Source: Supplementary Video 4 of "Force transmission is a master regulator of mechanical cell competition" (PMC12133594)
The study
The authors mix epithelial cell populations that differ in how strongly they adhere to each other, film them as a shared monolayer, and ask whether one population displaces the other and what mechanical forces do in this.

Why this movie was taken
It is one of several pairings of MDCK (dog kidney epithelial) lines. Green cells are E-cadherin knockout (E-cad KO) cells expressing LifeAct-EGFP, a label for actin; they still have cadherin 6 and form weaker junctions. Grey cells without fluorescence are E-cadherin/cadherin 6 double knockout (dKO) cells, which cannot form adherens junctions. Single panel: phase contrast merged with green epifluorescence. In phase contrast the authors identify cells extruded from the layer, of either type, as bright, round, smooth-edged spheres; dividing cells and floating debris can look similar. One frame every 15 min, with a printed clock from 0.0 to 24.0 hours. Scale bar 100 µm. The substrate is not stated for this movie.

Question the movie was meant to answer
When these two cell types share a monolayer, does the area held by each change over a day, and are cells of either type lost?

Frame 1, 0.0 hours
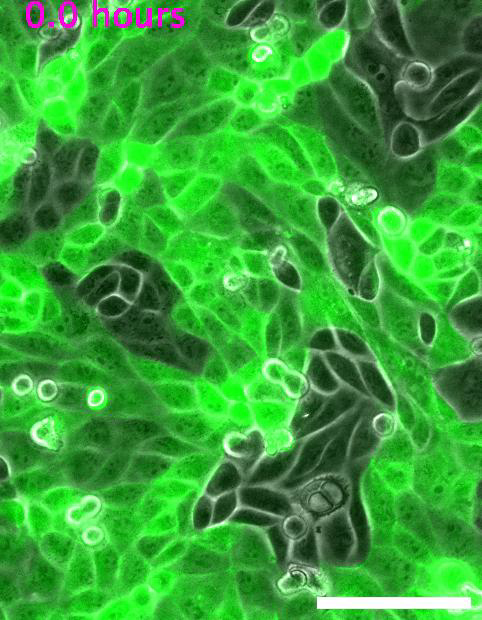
This is a confluent kidney epithelial sheet built from two MDCK lines that differ in how well they can hold on to their neighbours. Normally cadherins bind across cell borders and, through catenins, couple the actomyosin cortices of adjacent cells, so the sheet carries tension and each cell's shape and area depend on its neighbours' pull and push. The E-cad KO cells keep a weaker version of this link through cadherin 6; the dKO cells have no adherens junctions and probably rely mostly on substrate adhesion and crowding to stay in place. The experiment asks whether that difference alone lets one population take area from the other or drive its cells out.

At the start, the LifeAct-labelled E-cad KO cells form the continuous majority, and the dKO cells sit among them as single cells and islands of up to a couple of dozen. The dKO cells vary from small and compact to broad and flat, so they are not uniformly compressed. No obvious open gaps separate the populations, so either can gain ground only at the other's expense or by changing cell density. Round, bright cells, labelled and unlabelled, already lie on the sheet; some paired ones may be dividing, and one frame cannot show which were extruded.

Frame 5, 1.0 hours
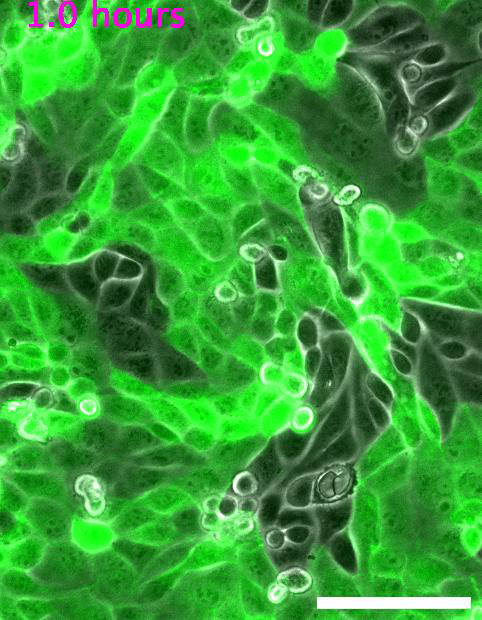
Both populations are remodelling their shared borders within the first hour, and ground changes hands in both directions. Between the central and right-hand dKO islands, a spread E-cad KO cell draws in to a compact, bright body within about 15 minutes. The lone dKO cell beside it joins the right-hand island, whose edge advances while the E-cad KO bridge narrows to a band. So rapid a withdrawal suggests actomyosin contraction or loss of attachment rather than slow crowding. Brighter LifeAct there may mean more cortical actin, but a thicker cell would also look brighter.

At the central island's opposite, lower corner, dKO cells round up from 0.2 hours and the edge retreats by roughly 40 µm. A cluster of small spheres now sits there beside E-cad KO cells, consistent with extrusion or death, though some could be dividing cells. The left-centre dKO island gains about a fifth in area over the same hour, so no overall winner is apparent yet.

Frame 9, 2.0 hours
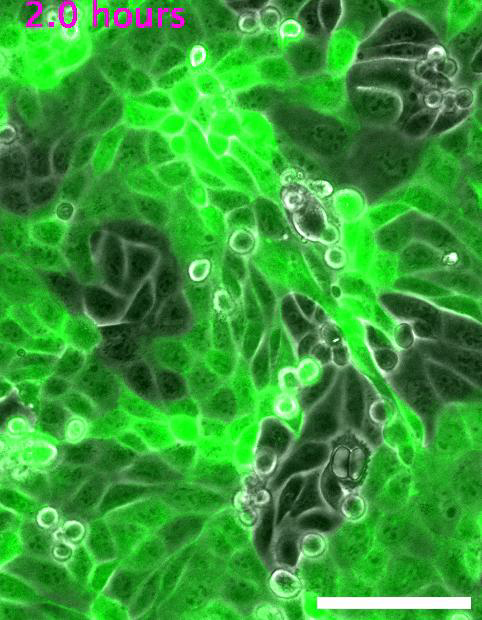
DKO cells lose ground where E-cad KO cells surround or flank them, but gain it elsewhere, so no overall balance has tipped yet. Between the left-centre and central islands, an isolated dKO cell narrows, rounds up by 1.8 hours and is a bright sphere by 2.0, while E-cad KO cells occupy its place: the clearest candidate extrusion so far. The long dKO cell above the central island also shortens into a rough-edged oval.

The central island loses ground at its upper flank and lower-right edge, and rounded cells appear at both. Neighbouring E-cad KO cells elongate toward the shrinking upper part. Without junctions, each dKO cell probably meets a neighbour's push or pull alone, though death or division could explain some rounding; the upper cluster follows one large rounded body at 1.5 hours.

The left-centre island, by contrast, spreads by about a third as its cells broaden, and dKO area summed over the field hardly changes. Further up, E-cad KO cells gather into a compact patch with brighter LifeAct, suggesting collective contraction or crowding, although greater thickness would also brighten them.

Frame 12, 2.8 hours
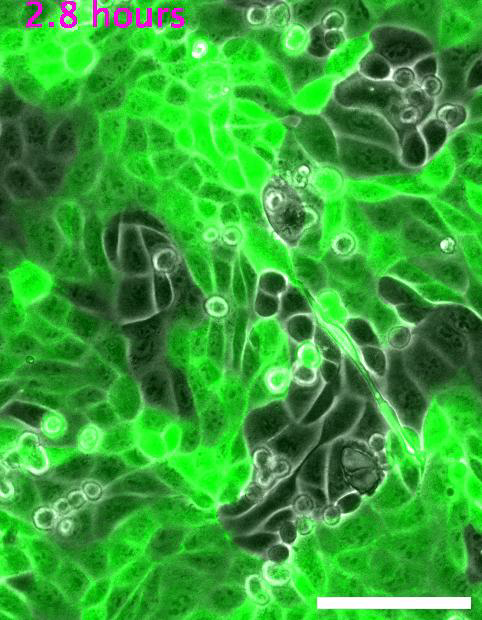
The central dKO island regains a little ground while its neighbours are reshaped. An E-cad KO wedge on its upper left withdraws, and dKO cells broaden into the space without a lasting gap. The lower-left edge also advances, while dKO cells at the lower-right tip stay small and rounded, so the island is being sheared as much as compressed.

The E-cad KO bridge to its right thins from a band to a straight, strongly LifeAct-positive strand with a rounded body at its upper end. That suggests cells held under tension while their attached area shrinks; contraction and dKO spreading could both contribute.

The left-centre dKO island narrows and lengthens between E-cad KO cells, and several dKO cells in the upper-right island become compact. The isolated dKO cell that rounded up at 2.0 hours turns ragged at 2.2 and is replaced by small bright fragments at 2.5, which fits extrusion followed by death. A neighbouring sphere that was already loose settles on the left-centre island's edge, so rounded cells can travel tens of micrometres over the sheet between frames.

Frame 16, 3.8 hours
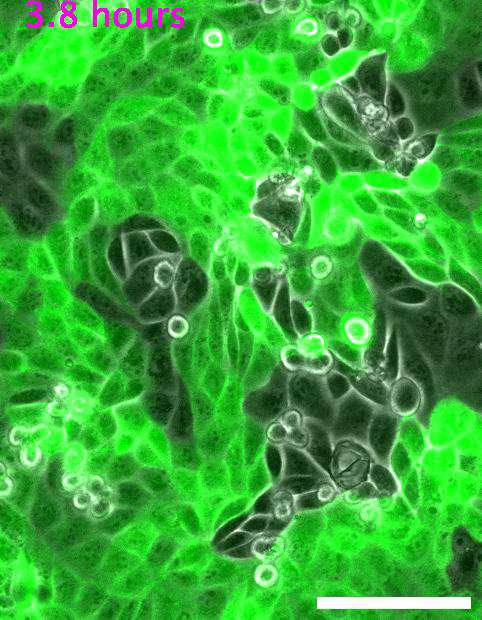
The E-cad KO bridge between the central and right-hand dKO islands fails, and the two islands join below it. Its lower end comes away by 3.0 hours, and within 15 minutes the strand pulls back tens of micrometres, its cells rounding into spindles with short tails. Such recoil supports the tension suggested earlier and points to a lost anchorage, although active contraction could add to it. One labelled body, probably from the strand, is a bright sphere by 3.8 hours, a candidate loss from the stronger-adhering line. dKO cells close the track without a lasting gap, many becoming broad polygons.

Elsewhere dKO cells yield. E-cad KO cells spread above the merged island, leaving narrow dKO cells between them, and its lower tail thins. New unlabelled spheres and a granular, fragmenting body appear along the upper border, suggesting extrusion and perhaps death. The upper-right island compacts around rough, bright material as E-cad KO cells occupy its lower-left flank, but dKO cells spread on its right. Area is therefore still being exchanged both ways.

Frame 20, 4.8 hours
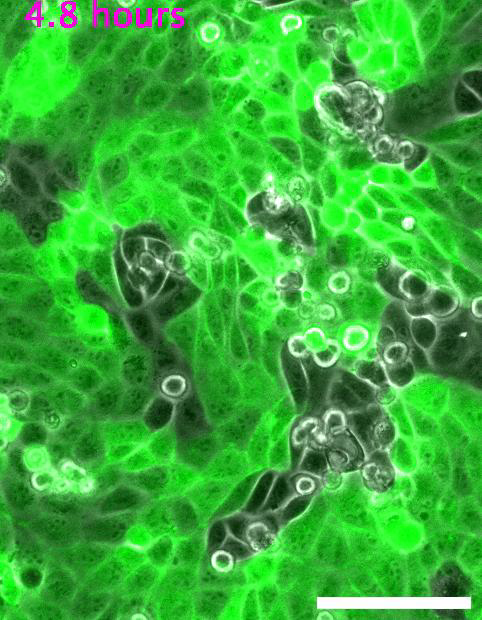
The balance now shifts clearly toward the E-cad KO cells, which advance from several sides while dKO cells compact, round up or disappear from the layer; dKO area falls by roughly a quarter within the hour. dKO cells at the neck of the merged island round up by 4.0 hours, and E-cad KO cells close in until the neck is only about 20 µm wide, roughly half its width at 3.8 hours. The central island's left edge retreats about 20 µm and its broad polygons compact, so the earlier gain was short-lived. Above it, a few narrow dKO cells are reduced to rounded bodies with E-cad KO cells around them.

On the right-hand island, several dKO cells round up together between 4.2 and 4.5 hours, suggesting shared compression or weakened attachment, though some could be dividing. Much of the upper-right island draws into a lobed mass, consistent with extrusion and death, but a few dKO cells stay beside it in the layer.

The dense E-cad KO patch beside the neck spreads as its LifeAct signal dims, so its earlier brightness probably partly reflected cell thickness. One of the spheres resting by the left-centre island shifts tens of micrometres along it, supporting detachment.

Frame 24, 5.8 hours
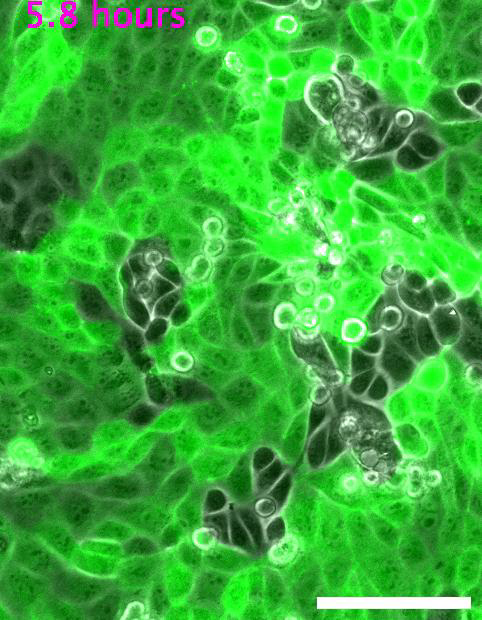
E-cad KO cells keep gaining ground, now mainly by squeezing dKO islands into smaller pieces. Left of centre, they take over the island's broad lower-right corner by 5.2 hours. Its upper dKO cells shrink to a tight cluster with bright borders, and the stalk is nearly severed by 5.8. The sphere once over this stalk now lies over E-cad KO cells, so it was probably an extruded cell resting on the sheet.

The small dKO remnant above the central island rounds up, turns granular and breaks into bright bodies as strongly LifeAct-positive cells occupy its place, which fits extrusion with death. A narrow E-cad KO wedge also enters the old neck, while the central island's tail draws apart to a thin link and packs tightly. Without junctions, dKO cells probably cannot share this load across an island.

In the upper-right island, dKO cells spread again beside the granular mass, so the loss is still local and partly reversible.

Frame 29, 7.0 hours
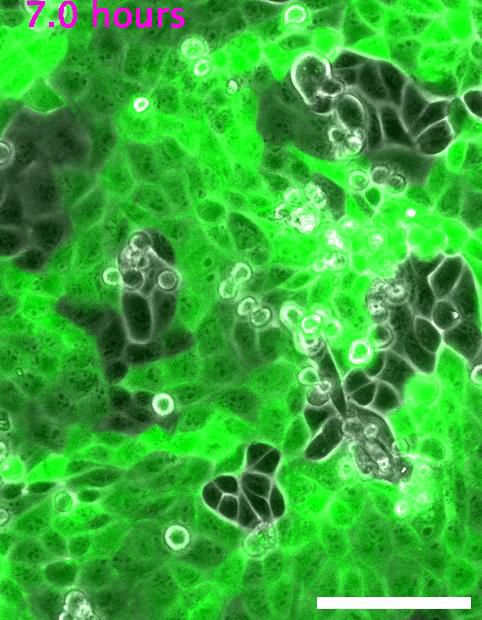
DKO cells recover ground in several islands, so the E-cad KO advance is still not a steady front. The upper-right island spreads markedly: from 6.2 hours dKO cells emerge along its upper side and flatten into broad polygons, while its granular mass dwindles to a few rounded bodies. Losing some cells may relieve crowding and let the survivors re-spread, although pull from retreating E-cad KO neighbours could also open this space.

The left-centre island does the same. Its upper cells become a cluster of rounded bodies, suggesting extrusion, while its lower cells relax from tight packing and spread sideways, reversing the thinning of the upper stalk; E-cad KO cells still cut off the lower fragment. The left-edge island nearly doubles in visible area, though some of its cells may have entered from beyond the field.

Compression persists elsewhere. The lower tail loses its thin link and contracts by about a quarter into a compact cluster with bright borders, and dKO cells round up along the right-hand island's left edge. A faintly labelled patch opens beside the fragmented remnant above the central island; it joins weakly labelled E-cad KO cells, so it is probably not surviving dKO tissue.

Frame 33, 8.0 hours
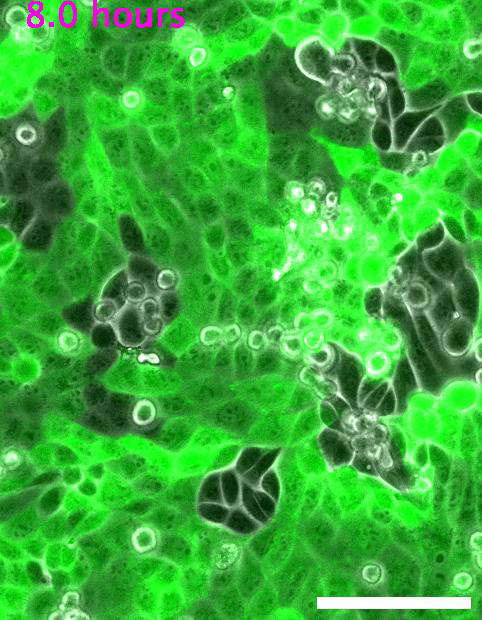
DKO recovery stalls rather than reverses: total dKO area barely changes this hour because losses in some islands are offset by gains in others. In the upper-right island, E-cad KO cells advance over the upper shoulder and the broad dKO polygons narrow. A large smooth sphere stands among these cells from 7.2 hours, and by 8.0 a cluster of rounded bodies replaces it, consistent with extrusion and perhaps death. The left-edge island loses about 30% of its area, its upper flank retreating by roughly 20 µm, while the left-centre island draws into a compact, domed group and leaves one dKO cell nearly isolated above it.

The right-hand island gains. Its polygons stretch into long, flatter cells with fainter borders and extend downward as adjoining E-cad KO cells withdraw, some into thick, bright bodies. dKO cells probably spread wherever neighbours release space, rather than being uniformly weak.

The compact lower island grows by almost a fifth despite tight packing, so compression alone has not removed it. The granular body at its tip drifts away over E-cad KO cells, suggesting detached material.

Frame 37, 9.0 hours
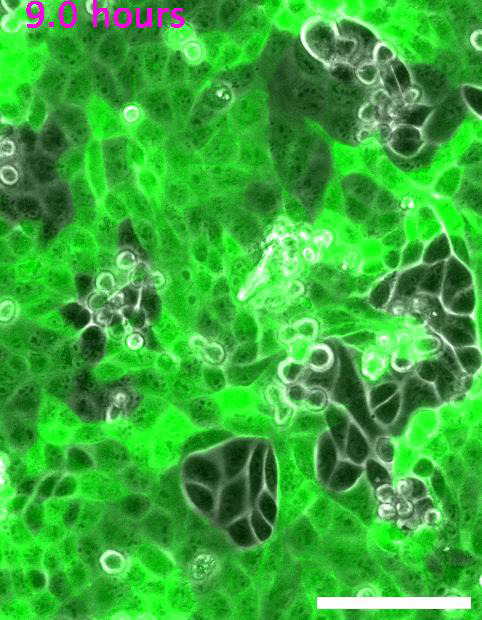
The dKO cells lose cohesion in one island and gain area in another, so neighbourhood still matters more than cell type alone. In the left-centre island, the domed group becomes a cluster of small, rounded bodies by 9.0 hours, consistent with extrusion or death, and well over half of its area is lost. E-cad KO cells close over its flanks and shrink the cut-off fragment below. A sphere over that fragment is replaced by a pair at 8.5, perhaps after division, and the pair's shifting position suggests loosely attached cells.

The compact lower island expands faster: its left and lower edges advance by roughly 10 µm as its cells broaden, adding about 60% to its area. This fits stored compression relaxing where E-cad KO neighbours yield.

In the right-hand island, the long dKO cells shorten into tightly packed polygons as brightly LifeAct-positive E-cad KO cells push in from the left, trailing fine, stretched strands that suggest traction. Lower down, dKO cells spread as the bulky E-cad KO bodies there diminish.

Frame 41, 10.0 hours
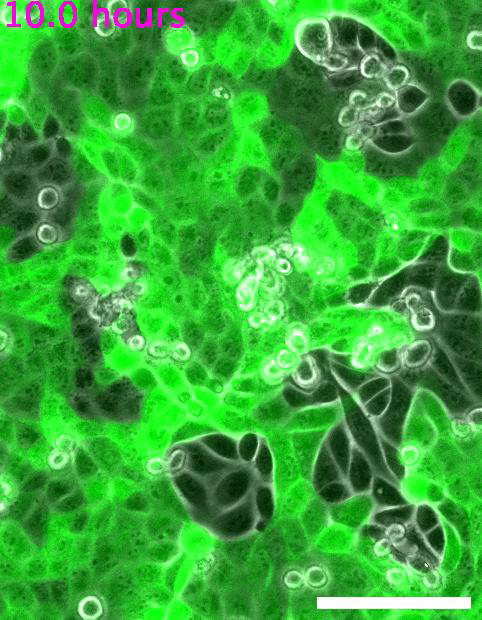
DKO cells recover so much ground that they again hold about a fifth of the field, close to their share at 0.0 hours, and some cells that looked lost turn out to be able to re-spread. At the tail of the merged island, the knot of rounded dKO bodies at 9.0 opens within 30 minutes into flattened polygons around a few persisting spheres, so rounding there was partly reversible. Left of the old neck, a rounded dKO doublet also flattens into the layer by 10.0, as daughters do after division, though reattachment is possible.

In the left-centre island, the rounded cluster becomes a granular mass, supporting death of some cells, yet dKO cells along its flank now rejoin the fragment I called cut off. The right-hand island's packed polygons broaden again.

E-cad KO cells beside the tail flatten from thick, bright bodies into a wedge with weaker LifeAct, entering the dKO region as one joined group. Both lines probably alternate between compaction and spreading as local forces change.

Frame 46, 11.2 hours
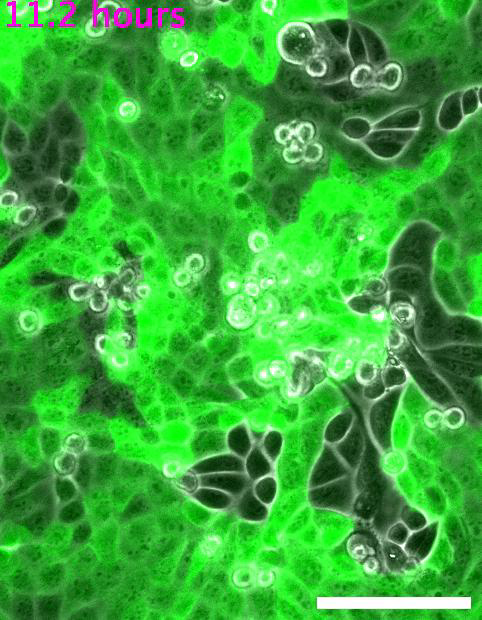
E-cad KO cells regain ground at several borders, so the last dKO recovery is again short-lived. The compact lower island loses its expansion: from 10.5 hours, brightly LifeAct-positive neighbours indent its upper edge while others close in on its left and lower flanks. Its broad polygons become narrow or rounded cells with bright borders. Most remain in the layer, so this is compression and shape change rather than clear loss.

E-cad KO cells also carve the right-hand island's upper part into a narrow, curved lobe. At its junction with the tail, dKO cells round up, leaving little connection. Within the tail, dKO cells still flatten and their borders fade, probably using space released locally.

Rounded bodies from the upper-right island shift tens of micrometres onto neighbouring E-cad KO cells, supporting detachment and extrusion while flattened dKO cells stay behind. The left-centre granular mass resolves into separate spheres, so it was weaker evidence of death than I suggested.

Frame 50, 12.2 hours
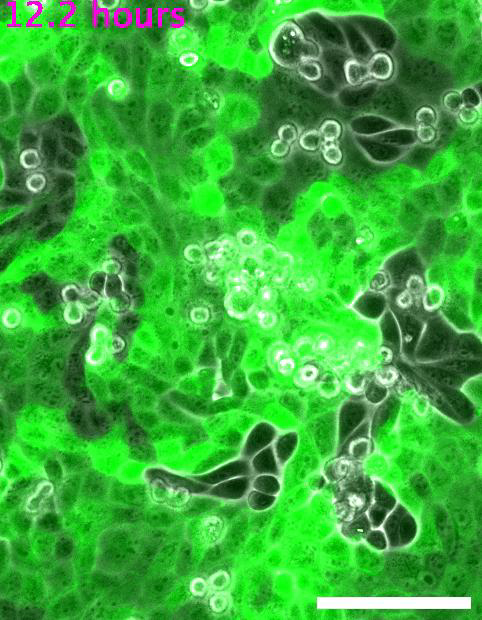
E-cad KO cells now break up the dKO cells' largest recent gain, the flattened tail of the merged island. From 11.8 hours they advance along its left side, and the broad dKO polygons there narrow, round up and give way to a granular cluster. At its lower right, dKO cells stay in the layer as a compact, bright-bordered group. This fits extrusion, perhaps with death, of cells that had only just re-spread.

The compact lower island is reshaped as well as squeezed: E-cad KO cells move up beneath it while its left tip extends roughly 20 µm into a thin process, probably by shear or spreading into locally yielding space. The right-hand island's upper lobe shortens by a similar distance, but dKO cells below it broaden.

dKO cells also expand at the upper-right island. Near its lower patch, a rounded cell becomes a bright sphere by 12.0 and a pair by 12.2, suggesting division, so proliferation probably offsets some losses.

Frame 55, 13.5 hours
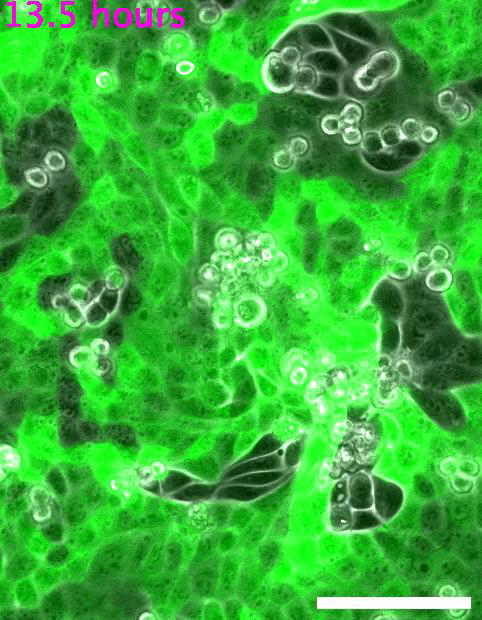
Both lines replenish themselves by division while E-cad KO cells go on dismantling the tail. A LifeAct-bright E-cad KO cell below the upper-right island rounds up by 12.8 hours, is a pair by 13.2 and re-spreads by 13.5. In that island's lower patch, a dKO cell rounds up at 13.0 and becomes two by 13.2. The bright pair beside it, probably daughters of the cell that rounded at 12.0, has still not flattened after more than an hour. dKO daughters may therefore sometimes fail to regain their place in the layer, a possible route to loss, though detachment without division is not excluded.

The tail's upper dKO cells narrow between closing E-cad KO flanks until a granular cluster occupies their place, leaving only a boxed-in group below it.

The compact lower island turns from a branched cluster into a crescent of long, aligned cells, which suggests shear or stretch by moving neighbours. In the right-hand island, dKO cells flatten and their borders fade, yet its upper lobe retreats about 20 µm; spheres now rest over or beside the E-cad KO cells there.

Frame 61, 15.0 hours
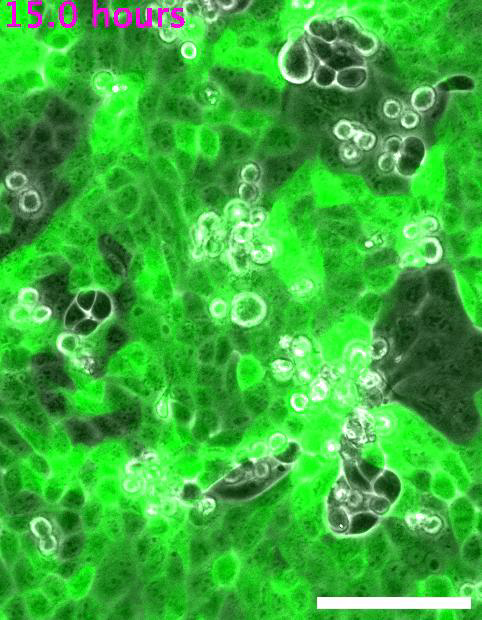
E-cad KO cells break the compact lower island apart, and the loss is abrupt. The dKO crescent stays largely intact until 14.2 hours; then its left arm narrows, rounds up and becomes granular. By 15.0 only a lens of flattened cells and one nearly severed cell remain, while more spheres lie over the E-cad KO cells at its former tip. Sustained stretch and squeezing probably overcame the thin arm's attachments, with extrusion and perhaps death.

In the left-centre island, E-cad KO cells divide the lower dKO strip and isolate a spindle-shaped cell above. The dKO cells between draw into a domed, bright-bordered rosette, so they stay packed together even without adherens junctions, probably confined by their neighbours.

The upper-right island's lower patch rounds into a doublet as E-cad KO cells close in. Only the right-hand island clearly gains: its dKO cells flatten, borders fade, and they fill the notch beside their lower lobe.

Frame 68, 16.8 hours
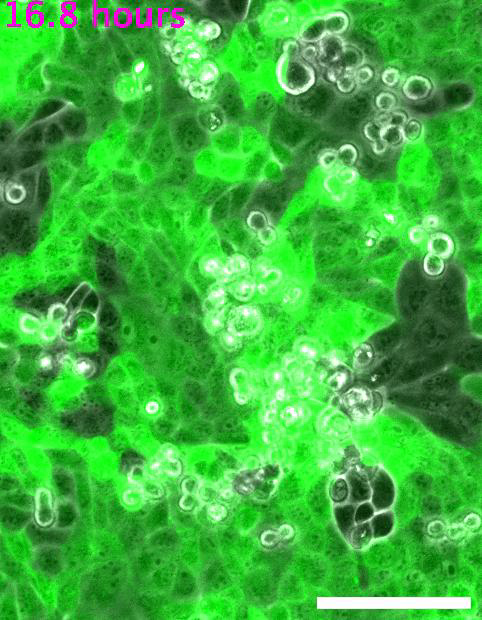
E-cad KO cells now close over the last flattened piece of the compact lower island. Its dKO lens shortens into an oval by 16.0 hours, turns granular by 16.5, and is a knot of small bodies at 16.8, consistent with extrusion and death of most of its cells.

The left-centre rosette is strongly deformed. Its dKO cells first lengthen, suggesting stretch or shear, then within the last 30 minutes shorten to a narrow group beside rounded bodies. The island as a whole keeps its area, because flat dKO cells persist along its flank and appear to reconnect with the spindle I called isolated.

The left-edge island retreats 10–15 µm along its middle and lower flank as its upper cells narrow, and the upper-right island's domed cells break into spheres. E-cad KO wedges scallop the right-hand island, yet its dKO cells advance between them and it gains about 15%. The tail group packs into a bright-bordered dome.

E-cad KO cells are not spared: a labelled spindle beside the left-centre island rounds into a persistent small sphere, a candidate loss.

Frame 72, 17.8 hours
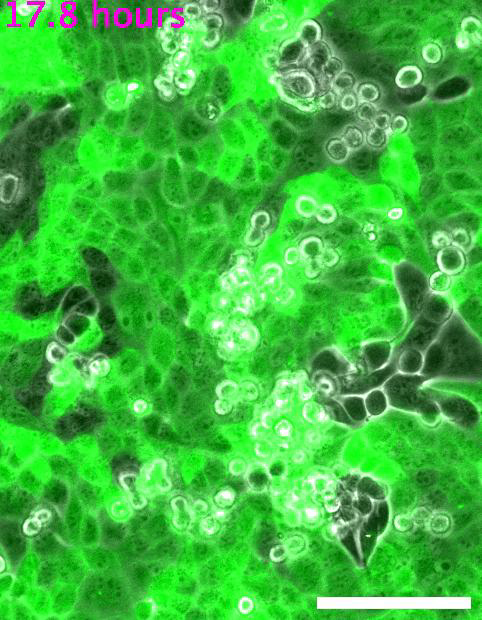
E-cad KO cells now squeeze the dKO stronghold, the right-hand island, which had been the one clear gainer and loses about a fifth of its area within the hour. Its broad, faint-bordered cells compact into narrow or rounded cells with bright borders. E-cad KO wedges cut in from above and from the right, shrinking the upper lobe to less than half its width. By 17.0 hours flat dKO cells occupy the site of the rounded bodies at the island's left tip, perhaps by re-spreading, so the island is reshaped as well as compressed. Release of the earlier stretch could add to the rounding. The left-edge island shrinks by about a quarter over the same hour, so pressure on dKO cells is not confined to one place.

The tail dome is starting to fail: its upper cells turn granular from 17.0, while the lower ones are drawn into tapered spindles, probably under stretch or shear.

The left-centre rosette re-broadens into a chain of several cells, and a couple of small dKO cells persist at the site of the compact lower island. Small, rounded bodies alone therefore do not prove loss.

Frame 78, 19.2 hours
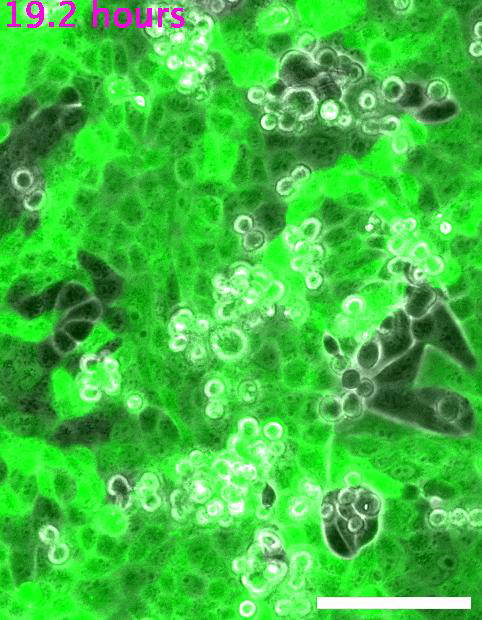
E-cad KO cells now break into the dKO stronghold from above and from the left, with short collapses following slower squeezing. The upper lobe of the right-hand island narrows to a spindle by 18.2 hours, then shortens into rounded cells by 18.5 and granular material by 18.8. On the left arm, the upper dKO cells round up or turn granular first. The flat pair below them lasts until 19.0, but two rounded bodies occupy its place at 19.2. This fits tension and compression overcoming the last substrate attachments, though these newest bodies could still re-spread. The lower-right dKO cells instead merge their outlines into a broad, flat lobe, so the island is partly being redistributed.

The tail group's tapered spindles shorten into a smaller dome carrying round bodies, which suggests released stretch and continued confinement. The left-centre chain keeps its bright-bordered cells, so domed packing does not reliably predict imminent loss, as I had suggested.

